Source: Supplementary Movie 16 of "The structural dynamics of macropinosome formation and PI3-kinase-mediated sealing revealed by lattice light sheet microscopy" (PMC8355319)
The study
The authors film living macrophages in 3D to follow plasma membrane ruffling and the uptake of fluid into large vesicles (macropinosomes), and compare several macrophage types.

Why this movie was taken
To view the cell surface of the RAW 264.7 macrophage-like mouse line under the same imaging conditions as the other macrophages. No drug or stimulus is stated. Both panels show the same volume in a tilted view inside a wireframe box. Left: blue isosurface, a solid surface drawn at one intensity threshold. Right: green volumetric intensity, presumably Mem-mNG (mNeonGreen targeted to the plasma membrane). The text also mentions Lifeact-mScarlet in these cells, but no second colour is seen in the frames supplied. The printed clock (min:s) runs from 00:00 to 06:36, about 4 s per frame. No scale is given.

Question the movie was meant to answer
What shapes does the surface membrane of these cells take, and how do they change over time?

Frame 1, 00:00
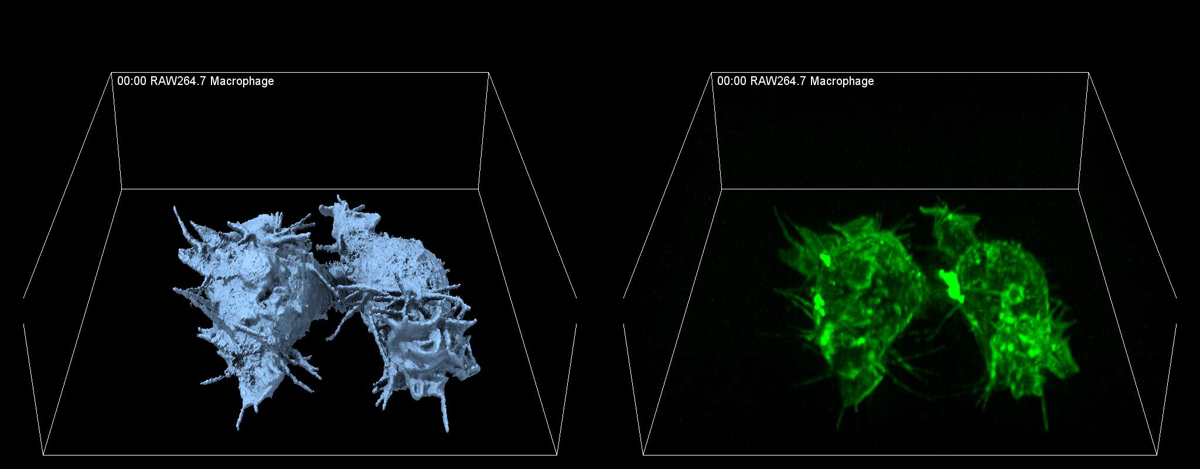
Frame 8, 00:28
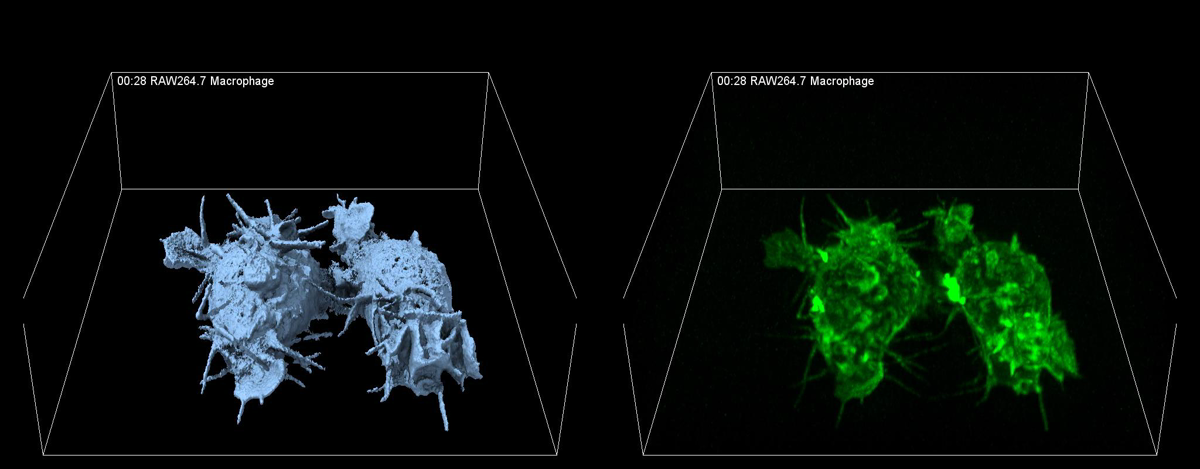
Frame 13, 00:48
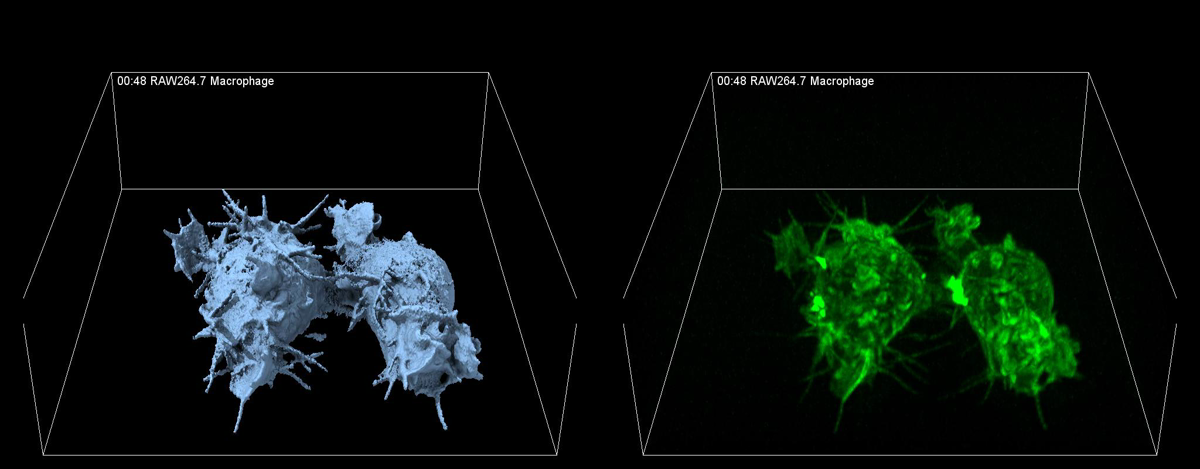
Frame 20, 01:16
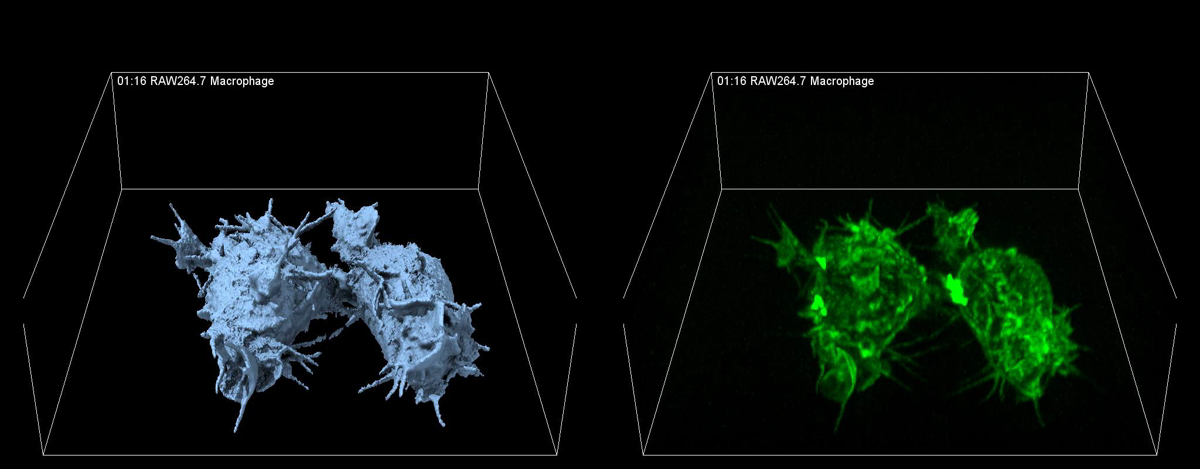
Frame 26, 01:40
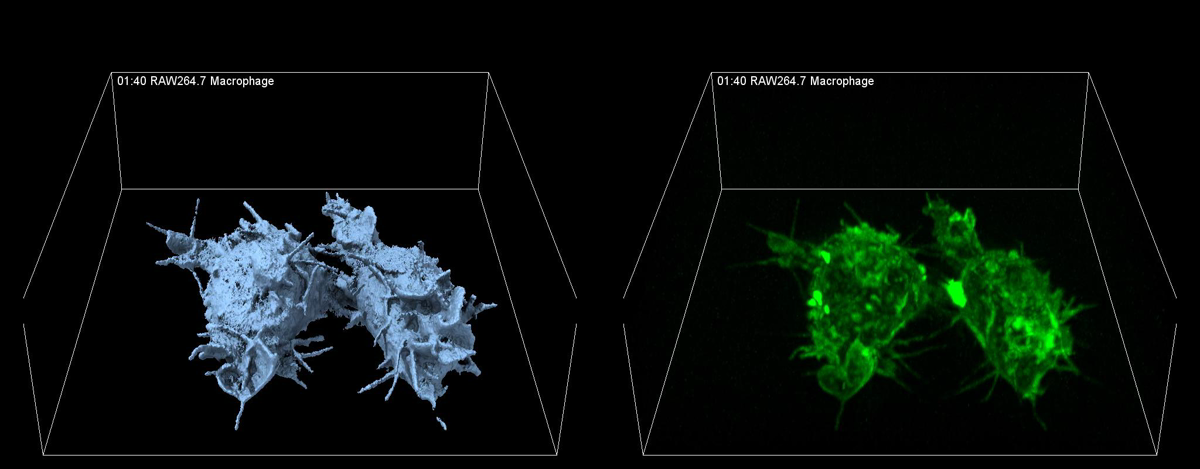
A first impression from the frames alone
Slow polarisation: an active lobe becomes a quiet tapering tail while the opposite side spreads. The notes follow changes over seconds, but the whole movie shows a slower reorganisation. At 00:00-00:48 the knob is a broad plate with short filopodia and the body behind the ruffles is a rounded dome. By about 02:08 the knob narrows and bears two filopodia. From about 03:20 to the end it is a tapering stalk with few protrusions, while the opposite side pushes sheets farther out and the dome gives way to a flatter, more triangular body. This could be front-rear polarisation without much displacement, with Rac-driven protrusion concentrated at one end and contraction at the other (inference). Passive spreading or a change in tilt could contribute.

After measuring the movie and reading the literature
One cell arm goes quiet as another spreads
In one of two macrophage-like cells filmed for six and a half minutes, a ruffling arm shrank to a narrow, still stalk while wide membrane sheets spread on another side, but the stalk's tip did not pull in and the cell did not become longer, so this looks like ruffling shifting from place to place rather than proven formation of a front and a tail.

What cannot be tested comes first: the movie is a rendering with no Rac, Rho, myosin or adhesion marker, there is one event in 1 of 2 cells, and it ends before any migration could be seen.

The right-hand cell does change shape slowly. Its upper knob begins as a lobe with a broad plate. Between about frames 25 and 60 the plate collapses in a burst of movement, leaving a stalk 36-43% narrower at eight of eight thresholds. Silhouette change at the knob falls about fourfold, 206 to 51 px per frame. Meanwhile sheets extend to the east, where reach in one sector grows from 58 to 126 px. The box is constant and both panels agree, so tilt and bleaching are unlikely causes. Two other measures of knob activity, shading and thin protrusions, do not show a clear loss.

The reading as front-rear polarisation is weaker. The main ruffles already faced away from the knob at frame 1, and the active side then turned by roughly 50 degrees away from the exact opposite. The stalk's tip does not pull in. The cell becomes less elongated, eccentricity 0.87 to 0.68, and its outline, after a dip, ends 14% larger. The centroid shift of roughly 2.4 um is as expected from added sheets. The dome sinks only slightly, and early.

The ordinary explanation is that ruffling moves between lobes. In the left cell an upper-left lobe also shrinks and quiets without forming a tail, though it partly regrows. In 1 of 4 other movies, Movie 14, an arm loses its plates and tapers while other margins ruffle; in Movie 13 patches move around the cell. The authors say that ruffling regions move laterally. I put this at 0.6, early polarisation at 0.25, respreading at 0.12 and artefact at 0.03. The knob's lasting quiet, and its overlap with the spreading, are the main points for polarisation.

The passages read do not describe this change; the paper uses this movie for tentpoles, rounded shape and membrane activity. Macrophage symmetry breaking and coupling of front and rear are established elsewhere (PMC5802837; PMC13279283). Only the description of this one cell is left as new. Raw volumes, a longer film and a myosin II reporter would decide.

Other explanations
(1) True front-rear polarisation (Rac front, myosin II rear). For: quieting and spreading overlap; lasting stalk; about 2.4 um centroid shift. Against: asymmetric at frame 1; tip does not retract; elongation falls; front turns away from the exact opposite; lower lobe stays active; centroid shift is as expected from added sheets. No reporter, so the mechanism is untested. About 0.25.
(2) Continued or post-division respreading. For: net projected area +14%, slight early dome fall, bright contact between the cells. Against: area first falls by about 7%; the neighbour does not spread (18152 to 18409 px); no midbody can be identified. About 0.12.
(3) Rendering artefact: tilt, drift, bleaching, threshold. For: only renderings are available, mean green falls 13%, and the contact patch drifts early. Against: constant box, both panels and eight of eight thresholds agree. About 0.03.
Light damage cannot be tested; the right cell's total change per frame rose from 940 to a peak of 1514 px, but the left cell's fell from 2364 to 1180.

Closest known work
Nearest: PMC8355319 (source, opened): ruffling regions that move around fetal liver macrophages. Same: ruffling shifts between places. Different: not described in RAW cells and no lobe followed as it becomes a stalk. What is left as new is only that one description in one cell.
PMC5802837 (opened, passages): primary human macrophages, actomyosin symmetry break, low contractility in front and high at rear; supplies the proposed mechanism with markers absent here.
PMC13279283 (opened, passages): local Rac activation raises Rho at the opposite side of HL-60 cells; similar geometry to rival 1, but optogenetic and with reporters.
PMC8375126 (opened, passages): lattice light sheet tracking of macrophage ruffles and filopodia; not whole-cell polarity in the passages read.
Search abstracts only, not opened: PMC7463699 (spreading fibroblasts gain a non-protruding rear), PMC7380942 (Rho and Rac at front and rear), PMC4900667 (membrane tension limits secondary fronts in neutrophils), PMC4342038 (spontaneous macrophage migration with elongation and lamellipodia).

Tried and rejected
Shading change as knob activity: too close to the body trend. Thin protrusions at the knob: rise and fall, no clean loss, so 'few protrusions' rests on the eye and the silhouette measure. Upper contour as height: mixes height with position and is masked by sheets. Knob brightness falls more than body brightness (75 to 43 against 50 to 37), which fits loss of folded membrane but also a thinner projection, so not used. Elongation as a sign of polarity: tested, came out against it. Silhouette-change map of other movies: qualitative only, no knob-like number drawn from it.

